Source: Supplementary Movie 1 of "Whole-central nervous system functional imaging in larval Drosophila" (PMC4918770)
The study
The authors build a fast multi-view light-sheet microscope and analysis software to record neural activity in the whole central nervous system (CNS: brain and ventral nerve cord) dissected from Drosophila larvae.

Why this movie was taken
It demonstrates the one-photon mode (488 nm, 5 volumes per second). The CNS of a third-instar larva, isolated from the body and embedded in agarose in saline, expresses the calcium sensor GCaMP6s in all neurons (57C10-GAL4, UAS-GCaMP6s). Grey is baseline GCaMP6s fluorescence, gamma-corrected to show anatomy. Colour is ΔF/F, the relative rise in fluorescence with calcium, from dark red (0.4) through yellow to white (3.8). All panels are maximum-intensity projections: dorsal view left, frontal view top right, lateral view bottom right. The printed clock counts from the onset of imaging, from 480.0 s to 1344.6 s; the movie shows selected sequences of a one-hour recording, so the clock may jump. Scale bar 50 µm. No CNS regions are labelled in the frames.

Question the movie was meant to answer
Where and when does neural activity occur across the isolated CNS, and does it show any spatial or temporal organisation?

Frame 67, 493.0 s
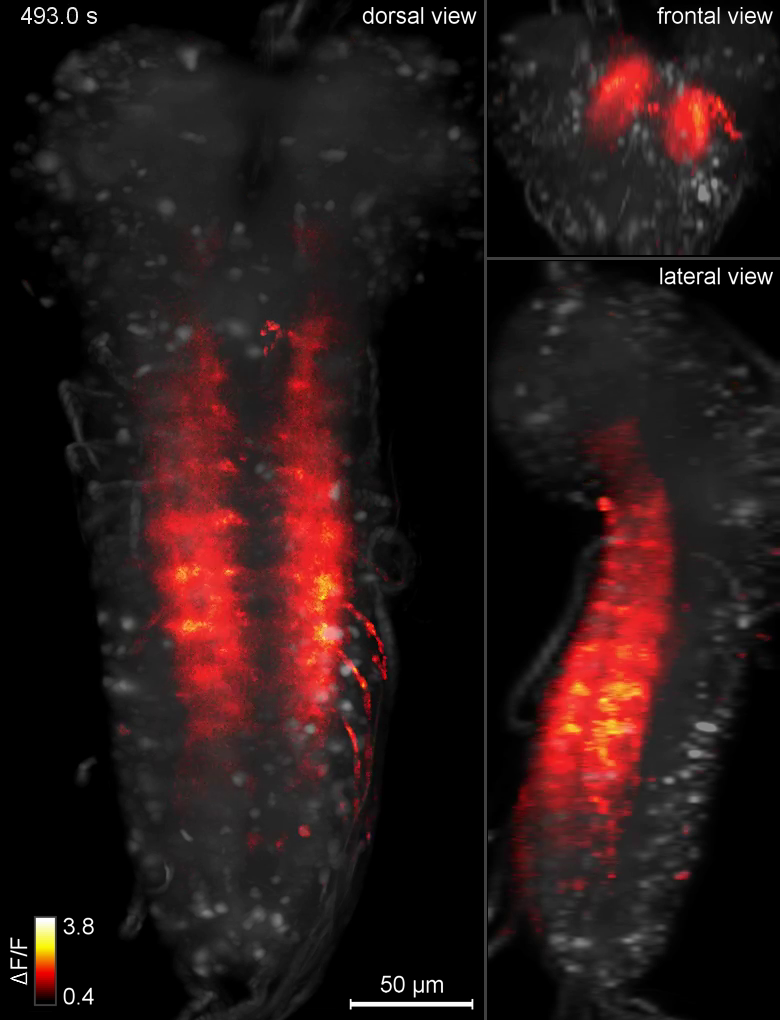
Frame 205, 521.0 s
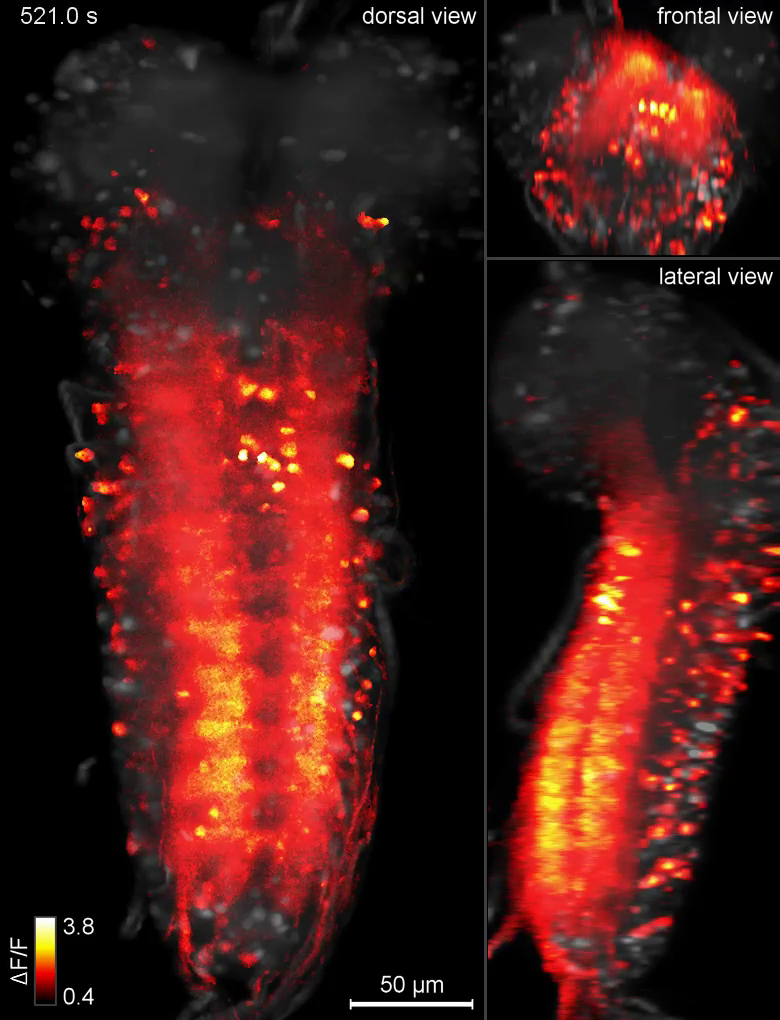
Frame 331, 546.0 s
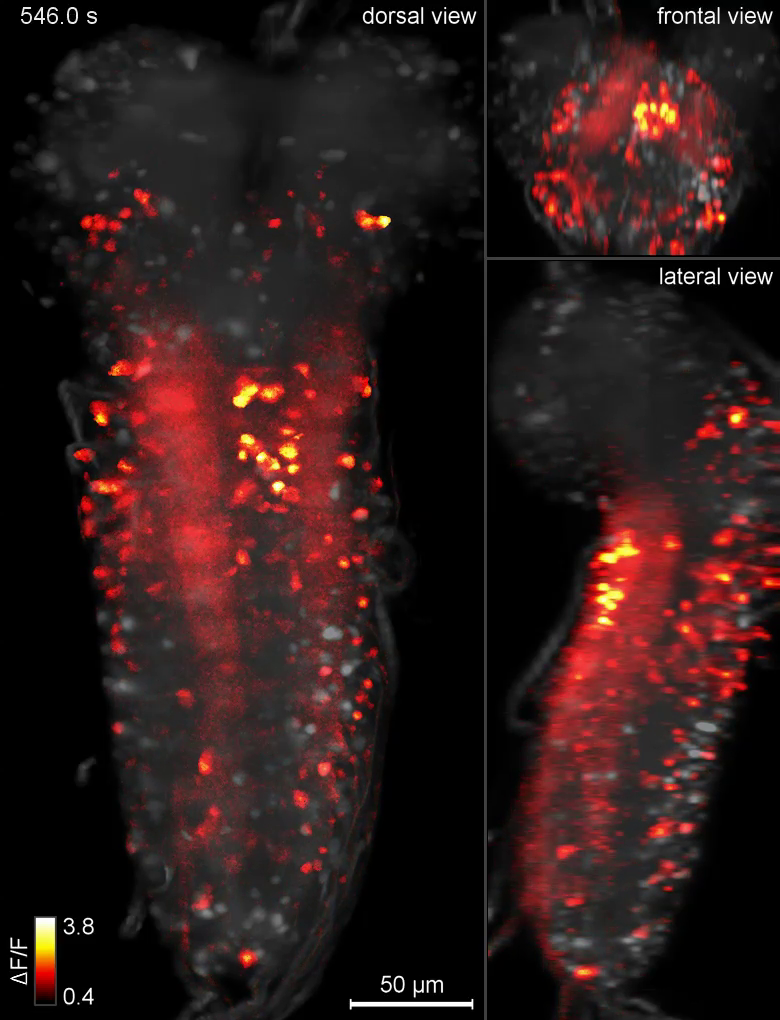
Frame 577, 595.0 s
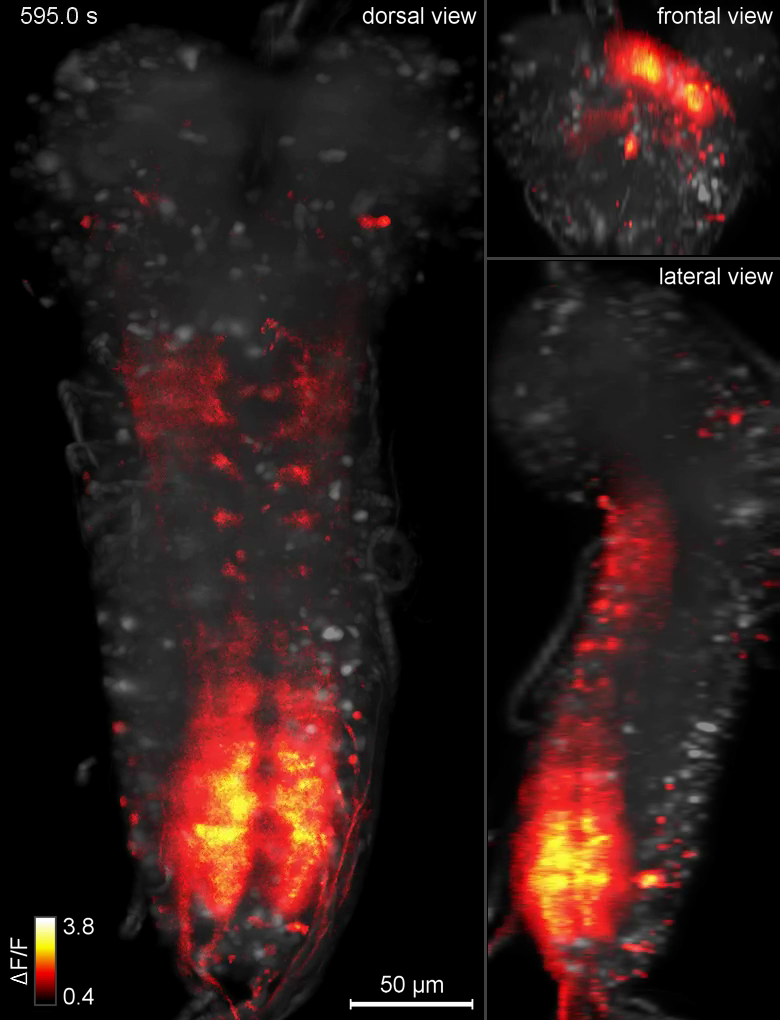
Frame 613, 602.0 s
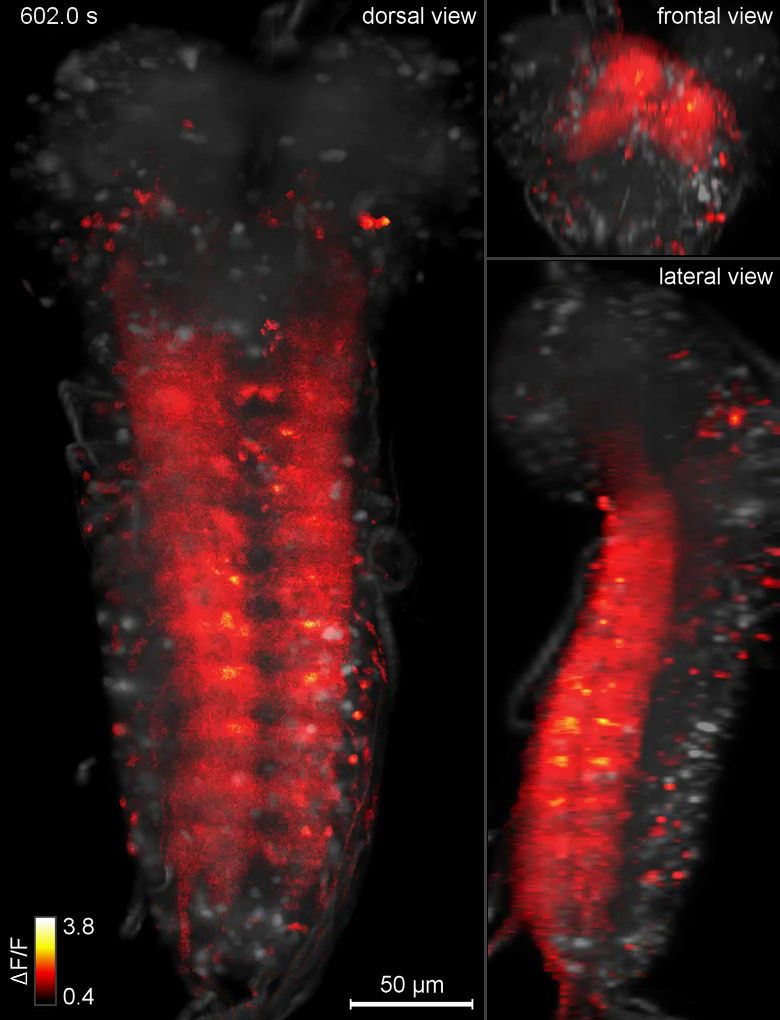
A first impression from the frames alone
Each visible backward bout is followed by a forward episode about 100 s after its onset. Noted onsets of activity are about 490, 791 and 1131 s for bouts with backward trains, and about 592, 896 and 1228 s for the next forward episodes: lags of about 102, 105 and 97 s. The near-silent gaps between vary more (roughly 5 to 28 s). The backward phase is long, and the first two forward phases are short. Inference: a slow variable charged by the backward bout (pump-driven hyperpolarisation, known in larval motor neurons, or a modulator) may set both the timing and the switch in direction. Only three cases, and the clips were selected.

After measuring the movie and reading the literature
Backward-to-forward crawl delay: three hand-picked cases, no rule
In one dissected fly-larva nervous system, all 3 backward crawling-like bouts shown were followed by a separate forward bout about 100 seconds later, but the clips were chosen, one of those bouts itself began with a forward wave, and in a second nervous system 0 of 3 testable backward bouts kept the delay.

The decisive tests could not be run: the full one-hour event list is not in these files, and nothing was perturbed. The replicate test that could be run went against the claim.

The ventral cord of an isolated fly larva makes waves of activity that run forward or backward, grouped in bouts. The first reader noticed that backward bouts were followed by forward episodes about 100 s after they began, and proposed a slow variable that times the switch.

The arithmetic holds in 3 of 3 cases in this one animal. Activity starts at 492, 791 and 1132 s; the next separate forward episodes start at 592, about 897 and 1228 s. Main waves have clear directions.

The rule is weaker than it looks. One of the three 'backward' bouts opens with a strong forward wave, about 7 s after its onset. The first bout contains a posterior burst and ambiguous events. The equal spacing depends on taking the first thoracic glow as time zero: from first backward to first forward wave the lags are 102, 92 and 81 s, and from the last backward wave they scatter more. A forward bout also follows a forward bout, after 75 s.

The gaps are partly made by the display, because colour is relative to a sliding baseline. Raw images show the cord still bright before the third forward episode, with a backward wave at 1199 s and a weaker event at 1213 s.

Movie 3 is the only independent preparation. Three backward bouts there have more than 105 s of unspliced follow-up, and 0 of 3 has a forward wave 90-110 s after onset. Two are followed by backward bouts, at 63 and 88 s; after the third, a synchronous bout intervenes and a forward wave comes at about 130 s. Raw images from Movie 4 agree and reveal no hidden clear forward wave. That animal has shorter bouts and a different microscope, so this does not exclude a habit of the first animal.

Three lags this tight arise 5% of the time if the true spread is 20%, and 18% if it is 10%, and the clips were selected.

The source paper describes bouts alternating with quiet, but no order or lag in the text, figures and supplements opened. The nearest paper opened, PMC12088524, reports transition probabilities that vary widely across 15 preparations. Pump memory is a possible cause of bout spacing (abstract only), untested here.

Conclusion: real numbers, no demonstrated regularity, mechanism untested.

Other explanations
1. Slow variable charged by the backward bout (pump or modulator) sets both delay and direction: about 4%. For: 3 of 3 lags agree; pump memory in larval motor neurons lasts tens of seconds (abstract of PMC10239822). Against: 1 of 3 backward bouts starts with a forward wave; 0 of 3 in the second preparation; forward follows forward once. No voltage, pump or modulator was measured.
2. Direction-independent recovery between bouts: about 45%, as a mechanism inside the best explanation, not an alternative to it. For: visible onset intervals are about 100, 106, 96 and 75 s here and 63, about 64, 57, 68 and 88 s in unspliced parts of Movie 3. Against: few intervals, and raw intensity has not returned to rest before the 1228 s episode. Untested.
3. Clip selection: about 60% that it contributes (overlaps with the above). Captions say 'representative motor sequences' and splices are present. It can create backward-then-forward order but not by itself equal lags.
4. Sliding baseline: distorts gap length and hides weak waves but does not create the large waves or move their directions.

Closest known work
PMC12088524 (opened) is nearest. Same: isolated larval CNS, spontaneous switching of programmes, here for 30 min in 15 preparations with transition matrices. It reports transition probabilities that 'varied widely' and preparation-specific direction biases; it also describes posterior bursts like the 561 s event. Differs: no fixed backward-to-forward delay in the passages read. I could not view its matrices. Left as new: nothing established, only three lags in one animal.
PMC4637366 (opened): forward and backward waves in repetitive bouts with irregular wave number; no lag rule in the passages read.
PMC10239822 (abstract opening only): pump memory of tens of seconds in a model of larval motor neurons.
PMC9616794 and PMC4635428 (abstract openings only): in tadpoles, pump memory shortens the next swim bout depending on interval.
PMC2839136: not in the open collection, not read.

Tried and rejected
Single threshold: replaced by four thresholds and three regions. Overlay only: cross-checked with raw panels of Movies 2 and 4. First Movie 3 direction fits on straight bands gave mixed signs because the cord is tilted; redone along the midline and by eye. On the tilted cord some events remain weak: the raw fits are loose for the first wave of the 5 s clip (r 0.31 rise) and for 693 s (rise r 0.18, peak r 0.86); 748 s is synchronous. The 808 s forward wave is recovered with the opposite sign (r -0.94), so the measure can find a forward wave in this movie. The raw fits also list tiny bumps near the noise (for example 199, 244 and 922 s, absolute r under 0.6); I did not count them as waves. Permutation of gaps: too few cases. Supplementary Fig 8 as an activity trace: too smooth. Wave counts n=30/70 as evidence on omitted bouts: not used, specimen identity not established.

